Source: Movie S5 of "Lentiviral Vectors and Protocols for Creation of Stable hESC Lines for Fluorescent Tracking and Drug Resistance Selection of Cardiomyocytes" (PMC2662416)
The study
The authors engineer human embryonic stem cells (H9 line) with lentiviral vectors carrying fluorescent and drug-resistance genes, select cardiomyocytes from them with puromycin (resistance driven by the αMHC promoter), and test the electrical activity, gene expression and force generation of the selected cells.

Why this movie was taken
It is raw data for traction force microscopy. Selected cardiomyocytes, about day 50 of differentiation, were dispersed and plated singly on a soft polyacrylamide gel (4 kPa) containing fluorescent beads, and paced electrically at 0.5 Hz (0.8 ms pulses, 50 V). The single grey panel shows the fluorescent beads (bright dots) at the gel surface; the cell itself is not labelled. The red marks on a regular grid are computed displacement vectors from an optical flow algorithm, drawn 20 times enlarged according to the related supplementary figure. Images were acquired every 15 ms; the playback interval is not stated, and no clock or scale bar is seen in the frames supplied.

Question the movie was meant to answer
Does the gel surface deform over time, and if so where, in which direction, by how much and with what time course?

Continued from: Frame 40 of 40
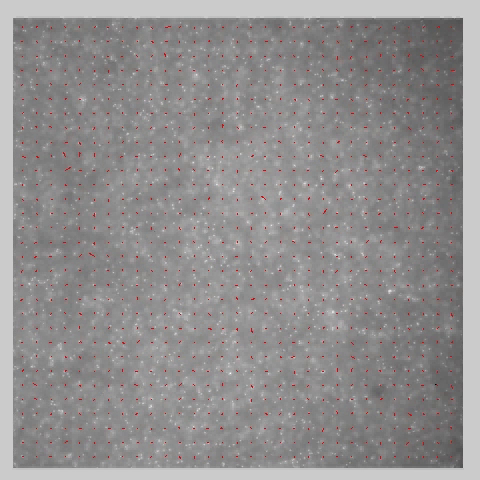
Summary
A cardiomyocyte turns an electrical pulse into calcium release, cross-bridge force and, through its adhesions, a pull on the gel. The beads show only that last step. If frames are consecutive (15 ms each), the cell transmitted no clear twitch from frame 1 to 16 (0 to 225 ms). At frame 17 (240 ms) two gel regions began to move toward each other along one diagonal, at about a tenth of peak, and by frame 18 the pull was plain. The diagonal is probably the long axis of an elongated cell with sarcomeres shortening between end adhesions. Displacement peaked at frame 21 (300 ms), stayed near its peak to about frame 22 or 23, then fell at both ends, one slightly ahead. About a fifth remained at frame 28 (405 ms) and about 5% at frame 31 (450 ms), with the last trace lost in noise by about frame 35 (510 ms). Relaxation was about twice as slow as contraction, probably reflecting calcium removal and cross-bridge detachment. The gel then stayed quiet to frame 40 (585 ms), as expected if it behaved elastically and the adhesions held.

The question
The movie answers clearly that the gel deforms, where, and in which direction: two opposed patches, centred about two thirds of the field width apart, move inward along one diagonal, strongest around frames 20 to 22, against the uncoordinated marks of frames 14 and 40. The amount is answered partly. At peak neither end moves more than about 0.25% of the distance between the patches after removing the 20-fold enlargement, but without a scale this cannot be given in micrometres or converted to force. The time course is clear in shape (frames 17 to about 31): a 10 to 90% rise of about 45 ms, a short plateau, a fall of about 100 ms, and about 110 ms between half-rise and half-fall. Its absolute timing depends on frames being consecutive. Only one twitch is shown, with no stimulus mark, so pacing capture and repeatability remain untested, and resting tension is hidden.

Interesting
First, the twitch looks brief. A width at half height of about 110 ms is shorter than the 190 ± 50 ms measured by force probe on spontaneously beating hESC cardiomyocytes (PMC3356329), a different preparation and measurement. Fast calcium removal or fast myosin could explain this, perhaps helped by selection through the αMHC promoter, but that is a guess. Skipped frames are an alternative: showing every second image would double the width to about 220 ms. If every pulse triggers a beat, the lack of a second twitch in the 23 intervals after onset only limits the true interval to below about 87 ms. Timestamped calcium and bead imaging, with myosin isoform staining, would test it.

Second, gel on both flanks of the cell's middle moved away from the pulling axis, more than twice as far on one side, starting and ending with the twitch. I am confident it belongs to the twitch. Outward motion on both sides is what sideways bulging of a squeezed elastic gel predicts, whereas a cell pulling on a side adhesion should draw gel inward. The inequality is unexplained and could reflect an asymmetric cell. Labelling the cell outline, paxillin and sarcomeres, then comparing with an elastic model that uses the gel's measured Poisson's ratio, reported as roughly 0.24 to 0.40 for polyacrylamide (PMC7612038), would separate these.

Third, both ends strengthened together and weakened within a frame of each other, without abrupt release. This suggests near-simultaneous activation of one contractile unit, although force balance alone would couple the ends, so confidence is moderate. Fast calcium imaging along the cell would show whether activation is truly synchronous.

